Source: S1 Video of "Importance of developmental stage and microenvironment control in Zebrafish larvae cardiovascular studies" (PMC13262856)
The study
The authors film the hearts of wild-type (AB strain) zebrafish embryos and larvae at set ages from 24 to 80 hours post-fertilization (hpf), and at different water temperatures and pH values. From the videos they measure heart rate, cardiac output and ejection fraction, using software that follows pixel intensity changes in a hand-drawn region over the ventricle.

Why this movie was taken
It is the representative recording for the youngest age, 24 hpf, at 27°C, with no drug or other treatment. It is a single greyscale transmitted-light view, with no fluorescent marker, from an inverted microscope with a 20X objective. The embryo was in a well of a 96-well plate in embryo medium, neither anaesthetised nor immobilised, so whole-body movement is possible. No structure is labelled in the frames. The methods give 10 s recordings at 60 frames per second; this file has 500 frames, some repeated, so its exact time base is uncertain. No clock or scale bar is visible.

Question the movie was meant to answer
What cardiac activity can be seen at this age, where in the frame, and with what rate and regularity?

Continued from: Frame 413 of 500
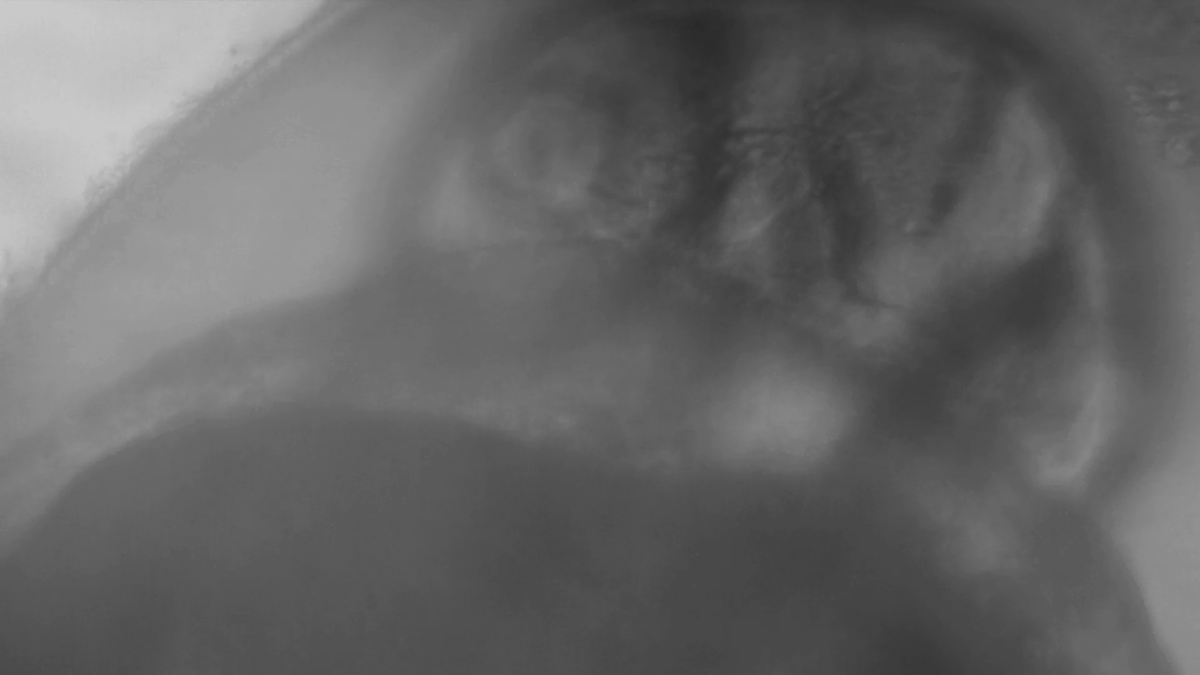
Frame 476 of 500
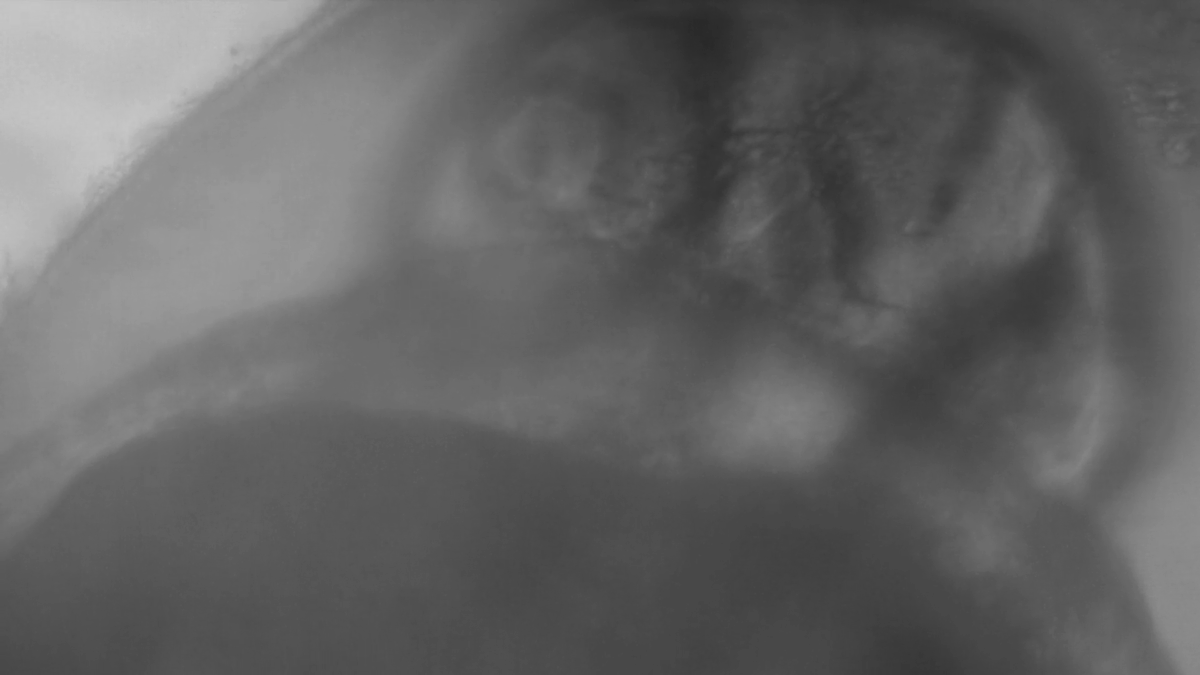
The heart contracts near frames 432 and 460 and lies at rest at frame 476, midway between beats. The wall flecks beside the bright patch are back next to the yolk margin, as in every earlier rest. Sixteen whole beats have now followed one another at 28–30 frames each, with no pause, extra beat or drift in rate. That steadiness suggests a settled pacemaker, unlike the irregular first beats described in other zebrafish embryos, and the file is long enough to exclude a frequent dropped beat but not a rare one.

The heart's pumping effect remains unseen. Nothing travels through the thin tissue over the yolk, so the tube may be moving plasma with few cells, moving blood out of focus, or pumping little as yet. The clear fluid outside the body still changes most in brightness, but only the tissue between head and yolk changes at the beat's own rhythm.

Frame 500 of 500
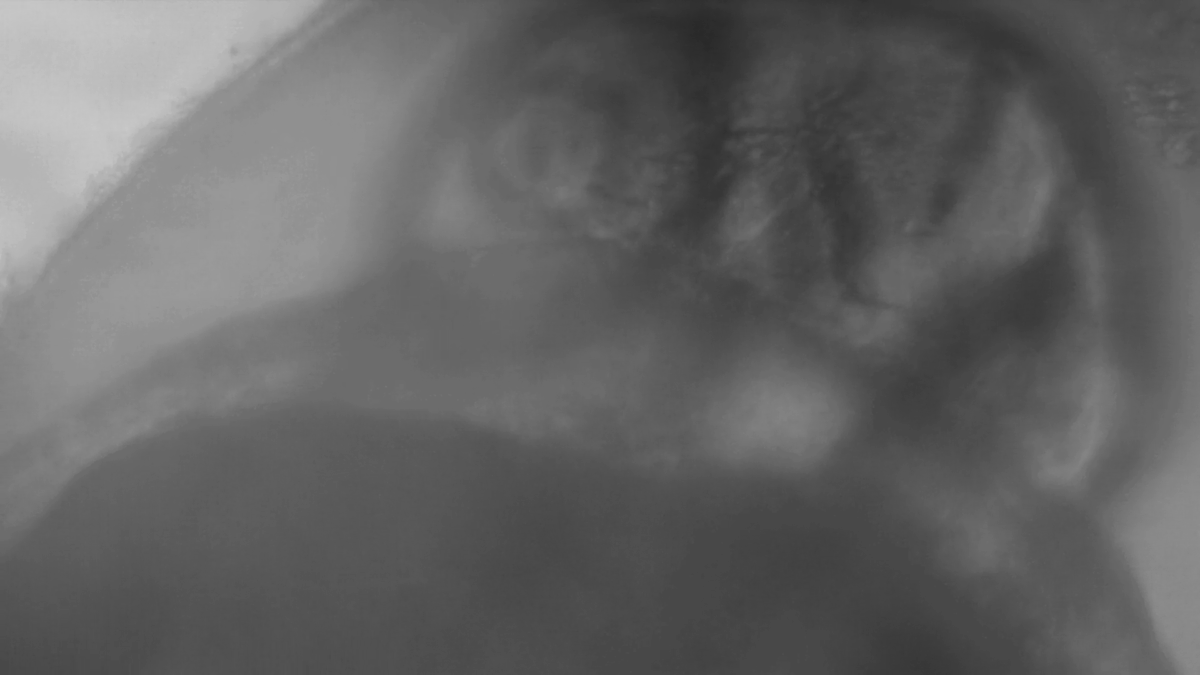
The heart beats once more, near frame 489, and by frame 500 it has almost relaxed. Fine grain along the yolk margin fades as the wall lifts and returns as it settles: the same cycle again, so compression does not explain it.

The movie therefore shows a beating heart at 24 hpf. Seventeen contractions come 28–30 frames apart, an average of about 29. If the 500 frames last the 10 s given for the recordings, that is about 1.7 beats per second, or 104 per minute; at 60 frames per second it would be about 125. The beats vary by only about 2% in spacing, close to what the frame rate can resolve. The beating tissue lies between head and yolk, below the presumed eye, beside the bright patch. What I cannot see is the lumen, blood flow or which end is the venous pole, so chamber volume, output and direction of conduction stay unmeasured.

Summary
At 24 hpf the zebrafish heart is known to be a simple tube between head and yolk. Pacemaker cells at its venous pole start a calcium-driven contraction wave that runs along the myocardium; the first contractions are slow and peristaltic (PMC7914448). With no valves and circulation barely starting, this wave does the pumping.

In this movie the heart beats throughout. Tissue between head and yolk, below the presumed eye and beside the bright patch, contracts 17 times in frames 1–500, near frames 27, 55, 84 and so on to 489. In each beat its pale wall flecks lift from the yolk by about a fifteenth of the gap between presumed eye and yolk, the yolk margin is drawn up, and the tissue dims. It then settles and rests for a little under half the cycle. The whole tissue starts to move almost together, but the end thinning over the yolk makes its sharpest movement about seven frames after the wall is highest. The head moves less than a tenth as far as the wall, so no coiling hid or mimicked a beat. I saw no blood cells streaming, and the brain stayed translucent.

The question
Cardiac activity is a local, regular contraction of the tissue along the yolk margin, from beside the bright patch to where the tissue thins over the yolk. Nothing elsewhere beats independently; the yolk margin and head are only tugged.

Beats come 28–30 frames apart, with a mean of 28.9 and variation of about 2%, and none is dropped or added. The rate is about 1.7 beats per second (104 per minute) if the file lasts 10 s. The study's 48 and 72 hpf movies support that time base, because their beat counts match their published rates of 147 and 173 per minute only if each lasts about 10 s. At 60 frames per second the rate would be about 125 per minute. By the same 10 s scale, this 24 hpf heart is slower than the older ones.

The lumen, output, ejection fraction and direction of conduction cannot be read. Lighting flicker in the fluid outside is larger than the heart's signal, so whole-frame intensity would miss this beat.

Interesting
1. The heart already keeps an even rhythm although no blood flow is visible. It may be moving cell-poor plasma, or blood may be out of focus. I am confident of the rhythm, but not of the flow. Labelled red cells (*gata1*:dsRed) filmed with a myocardial reporter would show whether each beat moves blood.

2. The two ends of the beating tissue finish at different times, with the end over the yolk last. This could be a travelling contraction or passive recoil. Confidence is low. A calcium reporter in a *myl7*:GFP-type background, with an inflow marker, would show where each wave starts and which way it runs.

3. The embryo appears still enclosed by a debris-coated chorion, and it does not coil. Stillness probably reflects gaps between spontaneous coils. I am fairly sure of the chorion but not of the cause of stillness. Minutes-long recordings before and after dechorionation, with a touch test, would check motor activity and whether the chorion alters the measured heart rate.

